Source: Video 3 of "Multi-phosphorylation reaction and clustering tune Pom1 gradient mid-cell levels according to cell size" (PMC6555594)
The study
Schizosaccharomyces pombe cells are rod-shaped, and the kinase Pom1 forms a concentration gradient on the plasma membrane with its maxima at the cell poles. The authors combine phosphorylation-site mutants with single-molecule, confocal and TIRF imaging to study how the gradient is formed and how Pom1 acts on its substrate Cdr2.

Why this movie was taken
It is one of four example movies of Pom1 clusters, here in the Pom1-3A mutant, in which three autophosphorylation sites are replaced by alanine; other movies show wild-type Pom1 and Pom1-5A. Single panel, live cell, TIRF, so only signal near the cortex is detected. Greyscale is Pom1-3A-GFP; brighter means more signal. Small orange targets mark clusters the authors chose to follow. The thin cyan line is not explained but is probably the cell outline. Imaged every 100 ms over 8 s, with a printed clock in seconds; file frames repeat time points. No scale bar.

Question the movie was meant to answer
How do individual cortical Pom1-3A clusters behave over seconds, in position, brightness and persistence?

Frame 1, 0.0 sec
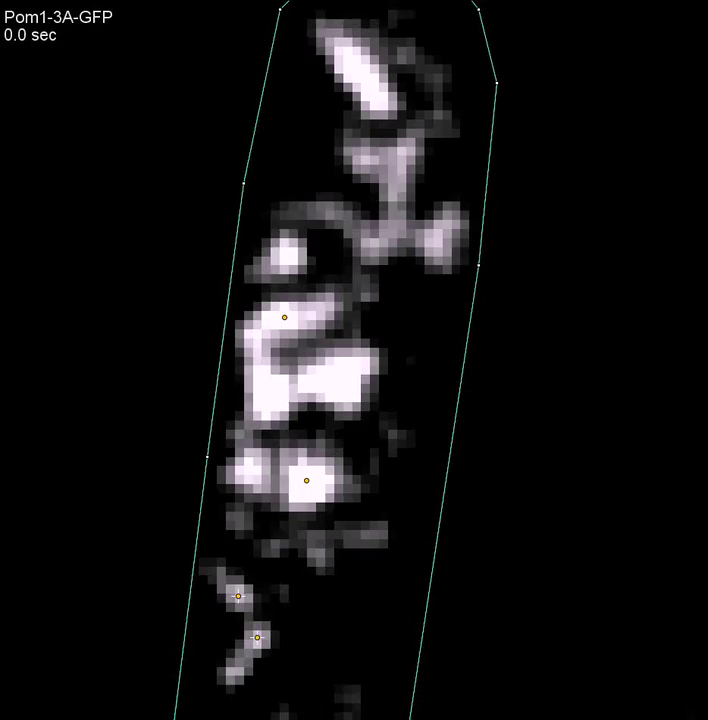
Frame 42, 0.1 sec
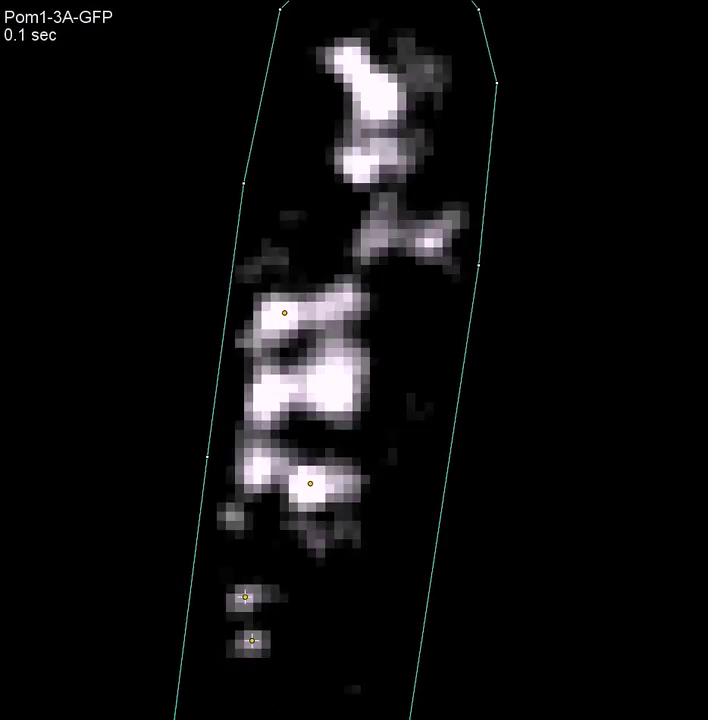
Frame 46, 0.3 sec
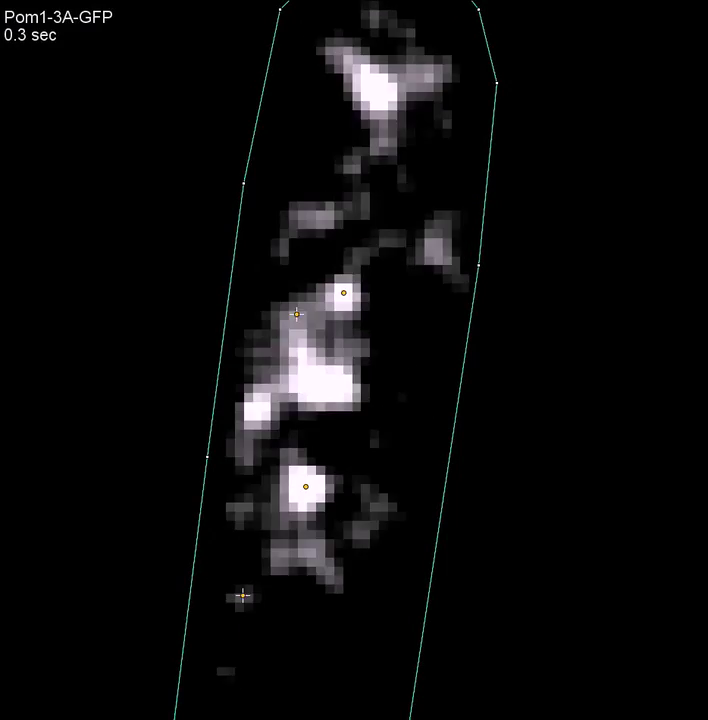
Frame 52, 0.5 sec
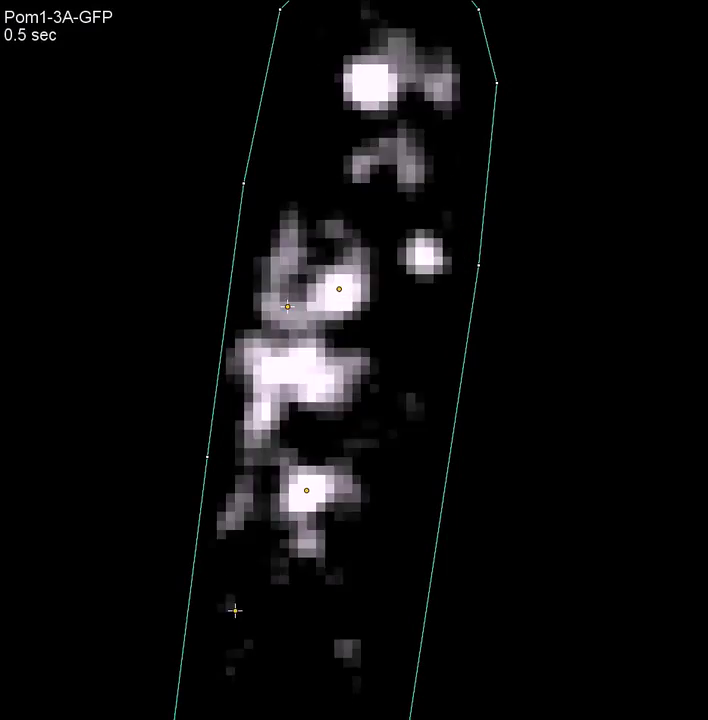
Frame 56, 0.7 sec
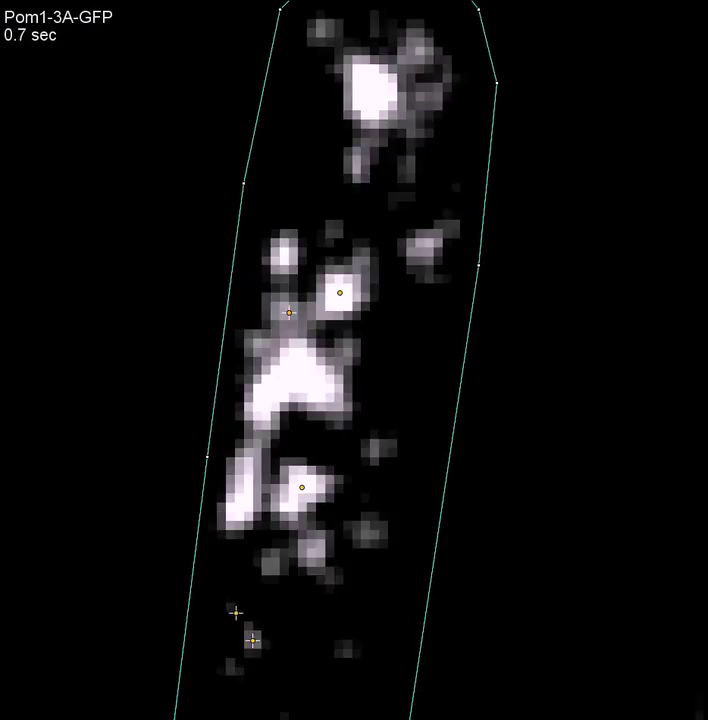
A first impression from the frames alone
The most distal flank site is reused late and rivals the pole while the rest of the membrane fades. Seen: faint followed clusters occupy this flank region at 0.0-1.5 s. After mostly undetected signal, spots reappear within a few camera pixels at 4.5, 6.0 and 6.6 s and nearly continuously from 7.1 to 7.9 s. At 7.4 and 7.8 s the spot is among the brightest signals, and at 7.8 s the pole is almost empty. The late spot looks at least as strong as the initial ones although total displayed signal has fallen about tenfold. Inference: fresh Pom1-3A binding, or diffusion of unbleached molecules from beyond the imaged area, may favour a particular distal location, so the momentary pole-to-middle distribution can flatten or invert. The notes followed the late spot without linking it to the starting site.

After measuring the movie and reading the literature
Pom1 spots return to a flank patch
In one yeast cell, clusters of the kinase Pom1 brightened again late at a small patch of cell side used at the start, but the patch was visited about once a second in between, chance within the visible footprint can explain it, and it outshone the pole in only one frame of the last eleven.

What cannot be tested comes first: there is one Pom1-3A cell, no raw intensity below the black floor, no wider field and no measure of which molecules are fresh. Cause is therefore open.

Pom1 clusters populate the fission yeast membrane, densest at the poles. The first reader noted that a flank patch far from the imaged pole, followed at the start, lights up again at the end. This is seen. Signal is above threshold in 16 of 17 frames before 1.7 s, 9 of 53 up to 6.9 s, and 9 of 11 from 7.0 s. Early and late spots lie within about two camera pixels, and drift is at most 0.4 pixel between successive averages. Late peaks (1891, 1999) approach the first frame (2222), but not the saturated burst at 1.1 s (3077).

Three parts of the claim shrink. The middle is not silent: eight brief visits occur and the longest dark run is 1.2 s. The patch beats the pole region in one of eleven late frames and averages about a third of it. The centre of signal moves towards mid-cell in that same single frame. The roughly 12-fold fading is also shaped by saturation and the black floor.

Is the patch favoured? Six of 16 distal episodes began there, against 1.9 expected if placed uniformly (p=0.007). But allowing for having chosen the best patch gives p=0.09, and placing episodes where the cell was visibly bright early gives p=0.04-0.12 for this site and 0.57-0.73 for the best patch. In the other movies, loose on-dark-on sites occur in 3 of 3, including both wild-type ones, whereas the strict late relighting is not convincingly seen in any. A local-memory test is positive in this movie and in wild-type Video 1, not in Video 2, and empty in Video 4.

Ordinary repeated binding is the best reading. The companion paper reports wild-type side clusters arriving about twice per square micron per second, staying under 2 s and wandering in submicron patches. With an assumed 80 nm pixel, about 0.6 arrivals per second are expected here; eight visits in 5.3 s is the same order. A cluster hovering at the edge of view is the main alternative.

The source legend has the early cluster vanish at 1.7 s and omits the return. The paper does describe dimming and regain, one same-place reappearance, and wild-type side windows that fill and empty apparently at random; further figures and supplements add no trace of this event. What is left as new is one unreported return at one site.

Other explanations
(1) Continuously occupied or edge-of-field patch that becomes visible with small height or brightness changes, about 0.12. For: longest below-threshold run only 1.2 s, site about 4 px from the outline, authors invoke leaving the field for a Video 1 cluster. Against: many frames at or near zero, which only means below the floor. Needs unthresholded data. (2) A real preferred patch, about 0.08. For: uniform null p=0.007; births after 1 s of darkness favour old places in main (0.50 vs 0.37, p=0.004, n=15) and Video 1 (0.34 vs 0.09, p=0.016, n=6). Against: footprint null and best-disk correction, Video 2 not significant (p=0.13, n=8), Video 4 no births, site chosen after viewing. The memory test never counted the 7.1 s return. (3) Entry from beyond the frame, about 0.04: no approaching track among detected spots, but a wider field would be needed. (4) Drift or whole-field flicker, about 0.01: shift at most 0.4 px, late correlation with the rest 0.14 over 11 frames.

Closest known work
Nearest: PMC6524964 (opened). Same: TIRF clusters that repeatedly bind and leave cell sides, under 2 s dwell, submicron confinement, similar brightness at tip and side, noisy single-frame gradient that time-averaging smooths. Differs: wild type, mNeonGreen, 200 ms, no analysis in the passages read of one site relit after several seconds. PMC6555594, the source (opened): dimming and regain, same-place reappearance after 0.1 s, fixed windows filling and emptying in wild type. Differs: this 3A return is not described. PMC4547846 (search abstract only): gradient buffering. Left as new: one unreported late return at one Pom1-3A site.

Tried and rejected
Drift (at most 0.4 px); whole-field flicker (r=0.14). A five-second silence: rejected, 8 brief visits and longest dark run 1.2 s. A lasting mid-cell shift: rejected, 1 of 11 late frames. 'Faint' starting cluster: wrong at 1.1 s. My earlier use of 16 of 27 distal spots as evidence for preference: replaced by episodes, 6 of 16, since consecutive frames are not independent. Not possible here: raw unthresholded intensity, a wider field, many 3A cells, bleaching state of molecules.

